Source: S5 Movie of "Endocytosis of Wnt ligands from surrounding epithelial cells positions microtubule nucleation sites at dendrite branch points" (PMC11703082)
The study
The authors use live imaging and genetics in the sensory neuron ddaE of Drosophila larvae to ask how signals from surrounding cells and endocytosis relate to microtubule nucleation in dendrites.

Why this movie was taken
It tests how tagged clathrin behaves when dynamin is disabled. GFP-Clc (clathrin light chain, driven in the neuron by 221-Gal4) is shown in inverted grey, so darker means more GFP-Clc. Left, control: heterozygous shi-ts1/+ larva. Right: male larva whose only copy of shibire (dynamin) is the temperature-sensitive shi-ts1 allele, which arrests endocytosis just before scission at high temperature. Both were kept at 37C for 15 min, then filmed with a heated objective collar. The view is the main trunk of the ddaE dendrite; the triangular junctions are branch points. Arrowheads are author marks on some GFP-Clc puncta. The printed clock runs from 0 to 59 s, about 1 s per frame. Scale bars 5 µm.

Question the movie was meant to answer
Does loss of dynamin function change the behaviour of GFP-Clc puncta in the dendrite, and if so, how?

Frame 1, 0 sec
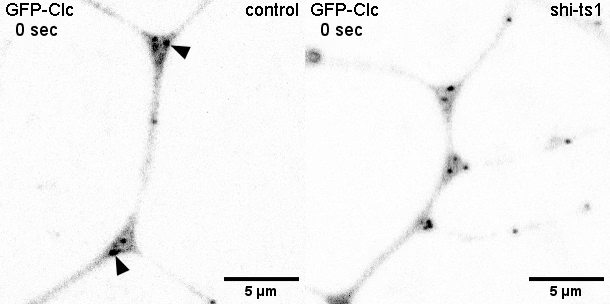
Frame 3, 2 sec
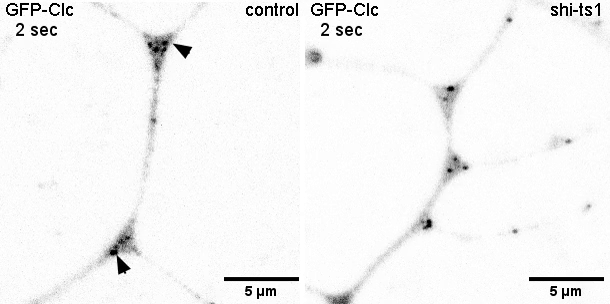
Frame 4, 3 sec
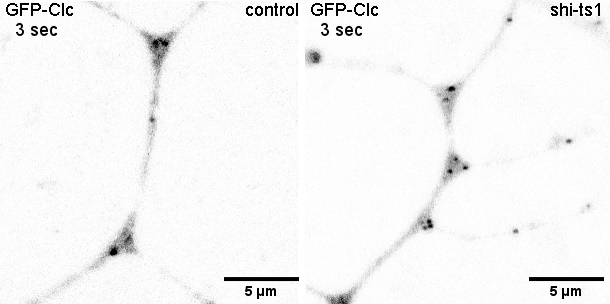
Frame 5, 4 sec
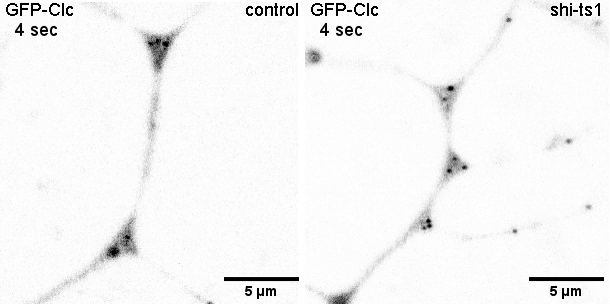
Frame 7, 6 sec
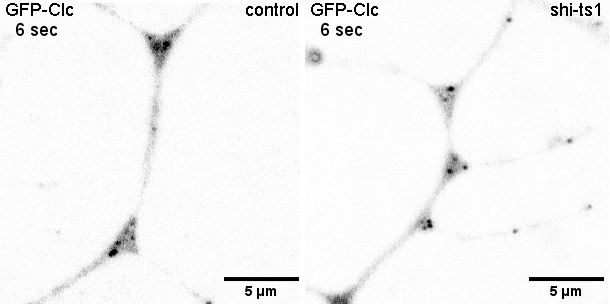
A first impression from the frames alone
The mutant dendrite is much stiller than the control, so part of the punctum immobility may reflect a paralysed larva and not arrested pits. Seen: the control image acquires a blank margin that changes during the movie, as drift correction would leave, and its whole dendrite blurs at 5, 21 and about 31 s. The mutant panel shows no comparable margin and only one marked blur, at 7 s. Known: shi-ts1 acts in every cell of the larva and causes heat paralysis by blocking synaptic vesicle recycling, so body-wall muscles should be quieter. Inference: the genotype may change tissue motion and focus stability as well as endocytosis, which would inflate apparent control turnover and mutant stability. Directed travel in the control trunk and side branch is not explained this way, but the second-to-second junction shuffling could be.

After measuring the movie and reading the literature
Mutant larva is stiller; clathrin difference mostly survives
In this one pair of larvae the control moved and blurred far more than the dynamin mutant, which the authors say is paralysed by heat, yet the control's clathrin spots still changed more than the mutant's when only its still, sharp frames were compared.

The first reader asked whether the mutant's frozen clathrin puncta partly reflect a larva that cannot move. The limits come first: there is one larva per genotype, the motion contrast did not recur in the only other temperature-shift pair, S6, and neither a membrane marker, a z-stack nor a ddaE-only block scored for moving puncta is available.

The motion difference in this movie is real. Margins left by drift correction record a control wander of 2.3 x 1.4 µm, with jumps up to 0.76 µm; the mutant wandered 0.27 x 0.13 µm. The mutant has a small margin too, so it was registered and not simply cropped. Control focus fails at 5, 21 and 31 s. The mutant blurs at 7 s and, unnoticed by the reader, fades slowly at its upper junction.

The likely cause is ordinary. Warm shi larvae are nearly immobile, and the authors used that paralysis to identify mutant males. That muscle contraction produced these jumps is inference.

Does motion manufacture the clathrin result? Mostly not, in this pair. With photon noise corrected, the punctum pattern one frame later correlates at 0.74 and 0.80 in two control junctions and 0.94-0.95 in three mutant junctions. Keeping only control pairs with steps as small as the mutant's and matched focus changes nothing: 0.77 and 0.81, with 5 of 52 control pairs reaching 0.90 against 105 of 119 mutant pairs. Adding the control's residual jitter, blur and noise to mutant junctions lowers them only to 0.92-0.94. The mutant's own defocus events leave its pattern intact.

Some measurements go the other way. The control's top junction loses its pattern across two of four blurs, though its bottom junction does so in none of three. Stage displacement weighs about as much as elapsed time in a regression. The bottom junction loses most of its correlation within one second and little later, and still control movies keep 0.85-0.94 at that lag. Motion may therefore inflate the control's fastest turnover; by how much was not measured.

Across movies, seven dynamin-blocked junctions keep 0.88-0.97 at lag 16 and nine control junctions 0.61-0.89; these ranges touch. That a larva-independent dynamin effect explains this is inferred.

Figure 5 scores moving puncta and shows reduced FRAP recovery, including with dominant-negative dynamin. S4 Fig shows puncta merging and budding in an immobilised larva. Paralysis as a confound is not discussed in the passages read. Verdict: observation confirmed, a genuine but probably minor confound, little novelty.

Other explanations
A. Motion and focus make most of the turnover difference. For: sixfold larger steps, twofold larger focus jitter, junction strain, 2 of 7 control junction-by-blur events with a clear pattern drop, lower lag-1 than still controls. Against: step- and sharpness-matched pairs, quiet epoch (0.77-0.79), rank test, degradation tests, real mutant defocus. About 15%.
B. The motion difference is mounting or individual variation, not genotype. For: one larva each, agarose under a taped coverslip, S6 not showing it. Against: author-stated paralysis; abrupt jumps unlike smooth thermal drift. About 35%.
C. Mutant looks still only because it was cropped after registration. Against: its own 1-4 px margin. Under 3%.
D. Noisier control images lower the correlation. For: greater noise in control. Against: odd/even-column correction and noise simulation. Under 5%.
E. Few bright arrested puncta dominate the mutant's score, so it reflects composition as well as stasis. Not excluded; not an effect of motion.

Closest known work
PMC10571804 (passages opened), nearest: shi larvae are essentially immobile at 30C (body motion range 0.011 vs 0.190 at 18C). Same paralysis; no dendrite or clathrin imaging. PMC9653092 (passages opened): review; shibire flies paralyse within 2 min at 29C, and dynamin block stalls clathrin structures. Same biology, no motion confound. PMC11703082 (source, opened): paralysis used to sex larvae, not examined as a confound. PMC6126864 (search opening only): alpha-Adaptin in ddaC dendrites; different question. What is left as new is only a size for the motion and focus difference in this one movie. The searches found no paper measuring it.

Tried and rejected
Cropped mutant panel: rejected by its margin. Repeated frames: none. Uncorrected correlation and a first simulation with too little noise: replaced in a check. The simulation is 2D; real mutant defocus events are a partial test of axial movement, but smaller and fewer than the control's. Single pairs across control blurs were lower than the same-lag mean in 6 of 8; averaging all neighbouring pairs left 2 of 7 clear drops. Punctum tracking: control stationary spot SD 39-63 nm, mutant peaks 21-83 nm, other control peaks 97-220 nm; a fiducial nearly as steady as mutant puncta argues against whole-field shake in the bottom junction only, the top control junction having larger residuals (0.6-0.7 px SD). Bleaching similar, about 46-61% of signal left.
Cross-movie counts at lag 16: dynamin-blocked junctions 0.88-0.97 (7 of 7), control junctions 0.61-0.89 (9 of 9): 0.89, 0.72, 0.69 in S3; 0.86, 0.83 in S6; 0.75, 0.83 in S7; 0.61, 0.70 in S5. The ranges touch (S3 top 0.89 vs S6 bleached 0.88 and shi-DN bleached 0.89), and magnification, temperature and, in the FRAP movies, bleaching differ, so this is weak support.

